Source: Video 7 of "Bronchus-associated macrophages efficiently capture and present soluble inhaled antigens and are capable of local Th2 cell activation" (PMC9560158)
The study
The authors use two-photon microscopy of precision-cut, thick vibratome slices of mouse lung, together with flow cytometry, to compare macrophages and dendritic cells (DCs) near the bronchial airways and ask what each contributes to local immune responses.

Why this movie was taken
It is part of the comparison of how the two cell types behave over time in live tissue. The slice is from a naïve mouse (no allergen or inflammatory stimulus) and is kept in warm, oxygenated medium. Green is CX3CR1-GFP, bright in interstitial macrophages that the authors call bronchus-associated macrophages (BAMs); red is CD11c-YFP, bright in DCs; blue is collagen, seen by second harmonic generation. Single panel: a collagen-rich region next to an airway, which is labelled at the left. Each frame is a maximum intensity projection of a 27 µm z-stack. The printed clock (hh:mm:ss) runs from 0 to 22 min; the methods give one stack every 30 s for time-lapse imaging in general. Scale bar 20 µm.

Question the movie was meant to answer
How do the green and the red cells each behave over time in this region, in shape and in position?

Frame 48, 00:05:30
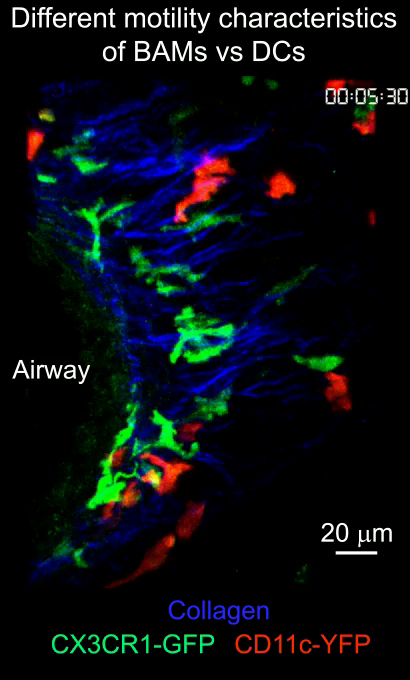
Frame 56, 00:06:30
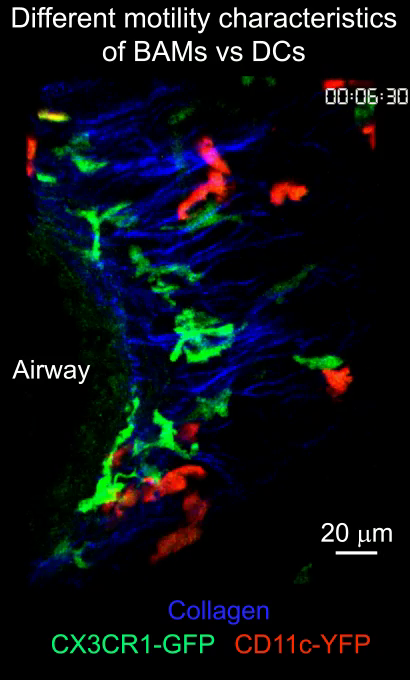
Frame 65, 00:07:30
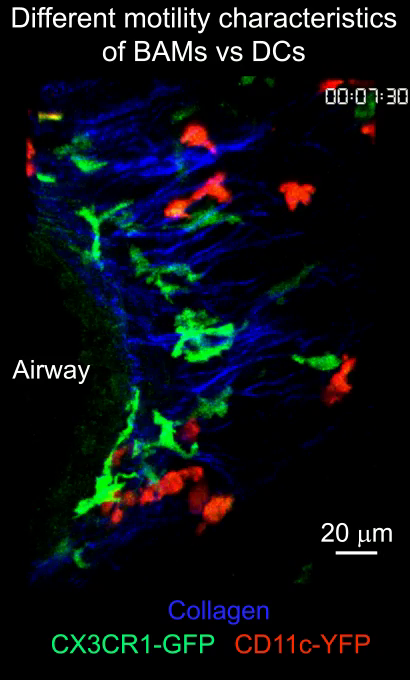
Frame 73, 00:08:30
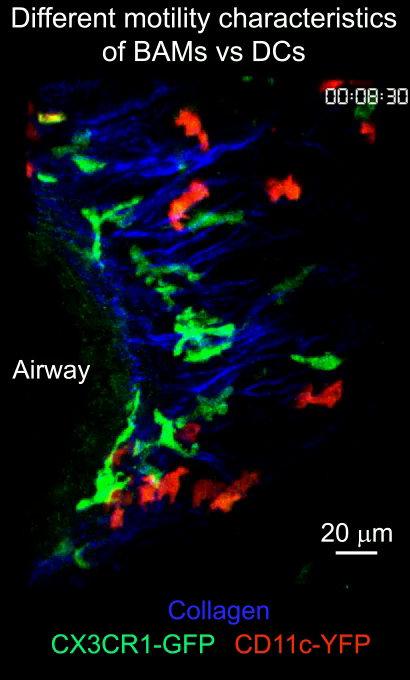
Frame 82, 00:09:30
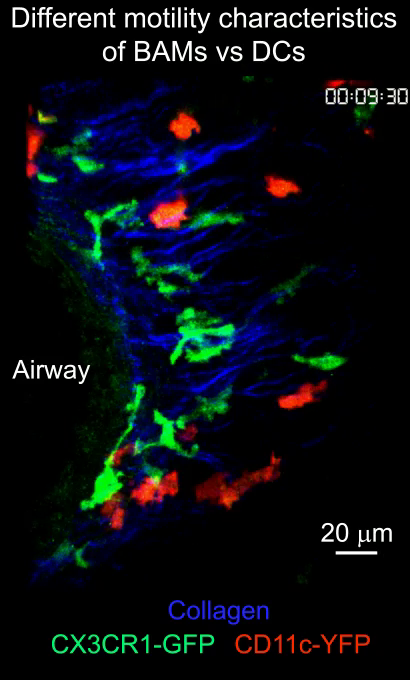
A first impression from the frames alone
One DC repeatedly overlaps, leaves and returns to the same small GFP cell. Seen: GFP and YFP signals coincide at about 5:00-6:00, again in much of 8:30-13:30, separate at about 14:30-18:00 while the DC gathers and trails a thin arm, then meet again from about 19:00 and coincide strongly to 22:00. The GFP cell hardly moves. Earlier notes treat encounters as brief passages or as the single lasting dim-DC pairing, so recurrent revisiting was missed. Inference: the DC may be tethered to a local site or repeatedly sampling one BAM. Projection overlap or simple confinement in a crowded niche would look similar.

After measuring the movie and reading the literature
A dendritic cell returns to one macrophage
In a living mouse lung slice, one roaming dendritic cell overlapped one nearly still macrophage for about 10 minutes, moved about 8 micrometres clear of it, then came back and settled over it; this happened once, and neither touching nor attraction is proven.

Whether the cells touch, and whether the DC is drawn to the macrophage, cannot be settled here: only a 27 um projection is available, and this is one return by one DC.

What is seen is clear. In the resting airway wall, one small GFP cell keeps its place within about 2 um while the collagen does not drift. After removing repeated frames, 45 stacks remain. A bright DC, followed as one object throughout, first lies beside this cell, then covers part of it from about 4.5 to 13.5 min. It withdraws to an 8.1 um gap at 17.5 min, trailing a thin arm, and returns to cover 86-88% of the core from 20.5 to 22 min. The first reader's two early episodes are one visit with a graze between.

Chance explains much of this. Placing the core elsewhere on the ground the DC swept gives two or more visits in 41% of positions, and as many visits with as much dwell in 11%. Walks built from the DC's own steps give two visits about half the time, also when loosely pulled to a random centre. The DC moved no more slowly while overlapping. Another DC without a GFP cell in its territory also stayed local.

Other measurements go against a plain chance reading. The DC's range is not smaller than that of a free walk, so true confinement is not shown. The full sequence of visit, clear gap and near-complete return occurs at only 2.4% of shifted positions, or 3.5% of well-visited ones. Free walks return that soon from the farthest point in 2.5% of runs, or 9-13% when persistent. Of 15 GFP objects, 7 were covered at some time and only this one twice. These criteria were chosen after seeing the event, so I favour short-range wandering at about 60%, leaving selective return possible.

Video 4 shows a lasting DC-macrophage pair and a DC that nears one macrophage three times, fading from view between; Videos 5 and 6 were not tracked. The source paper reports frequent contacts and dynamic interactions and proposes antigen transfer, but Fig 8 plots only motility, and its contact times in Fig 7G are for T cells. The nearest independent paper counted macrophage-DC contacts in fixed naive lung. A timed leave-and-return is what remains new, as a single case. Unprojected stacks and return rates across many DCs would decide it.

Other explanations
1. Selective revisiting or tethering to this BAM (about 28%). For: the 2.4-3.5% strict result above; from its farthest point a free walk returns in time in 2.5% of runs, 9-13% with step persistence; the return leg turned to random headings touches the core in 23% and covers >=80% in 6%; the DC forks around the GFP cell and ends centred on it. Against: start point and criteria chosen after the fact; n = 1; no slowing on contact; looser nulls are unremarkable; walks pulled to the DC's mean position return in 35-87%, though that centre comes from the same track.

2. Overlap only in projection, at different depths (about 10%). For: a 27 um maximum projection keeps red and green independently, so yellow cannot show contact. Against, weakly: the DC edge runs beside the GFP cell at 0-3.5 min and splits around it at 19-20 min.

3. Identity swap between DCs (about 2%). Dimmer DCs touch it at about 12-16 min, but brightness and area stay continuous.

4. Drift, bleed-through, duplicated frames: excluded as the cause. Collagen is stable; duplicates were removed; weak YFP signal in green follows the DC body but is far dimmer than the GFP core, which stays bright when the DC is away.

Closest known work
PMC9560158 (source, opened): same cells, frequent contacts and dynamic interactions; no leave-and-return analysis found in the passages and figures read.

PMC5964136 (nearest independent paper, opened, passages): fixed naive mouse lung; about 40% of airway-adjacent IM2 contact CD103+ DCs and 20-40% of CD103+ DCs contact IM2. Same pairing and place; static, so it cannot show a return. What is left as new is a single timed leave-and-return.

PMC3458805 (opened, passages): two-photon motility of CD11c-EYFP airway DCs in living slices; no macrophage partner in the passages read.

PMC4366375 (opened, passages): trachea, mast cells and DCs; contacts appeared stochastic and infrequent; different partner.

PMC3157232: tried, not openly available, not checked.

PMC6212557 (abstract only): CD169+ macrophage-DC cooperation in lymphoid tissue.

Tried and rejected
Duplicate frames: removed. Drift: rejected. Slowing on contact as a sign of tethering: opposite trend. Three separate episodes: not supported. My own first explanation, active confinement of this DC: not supported once its range was compared with free walks, so narrowed to short-range wandering. Video 4 yellow-green gap: noisy because the DC fades out. Automatic tracks of two upper DCs merged and were not used. Text labels picked up as objects were ignored; segmentation of GFP objects may split one cell into two, and the 10% coverage cut-off misses edge contacts on large cells.

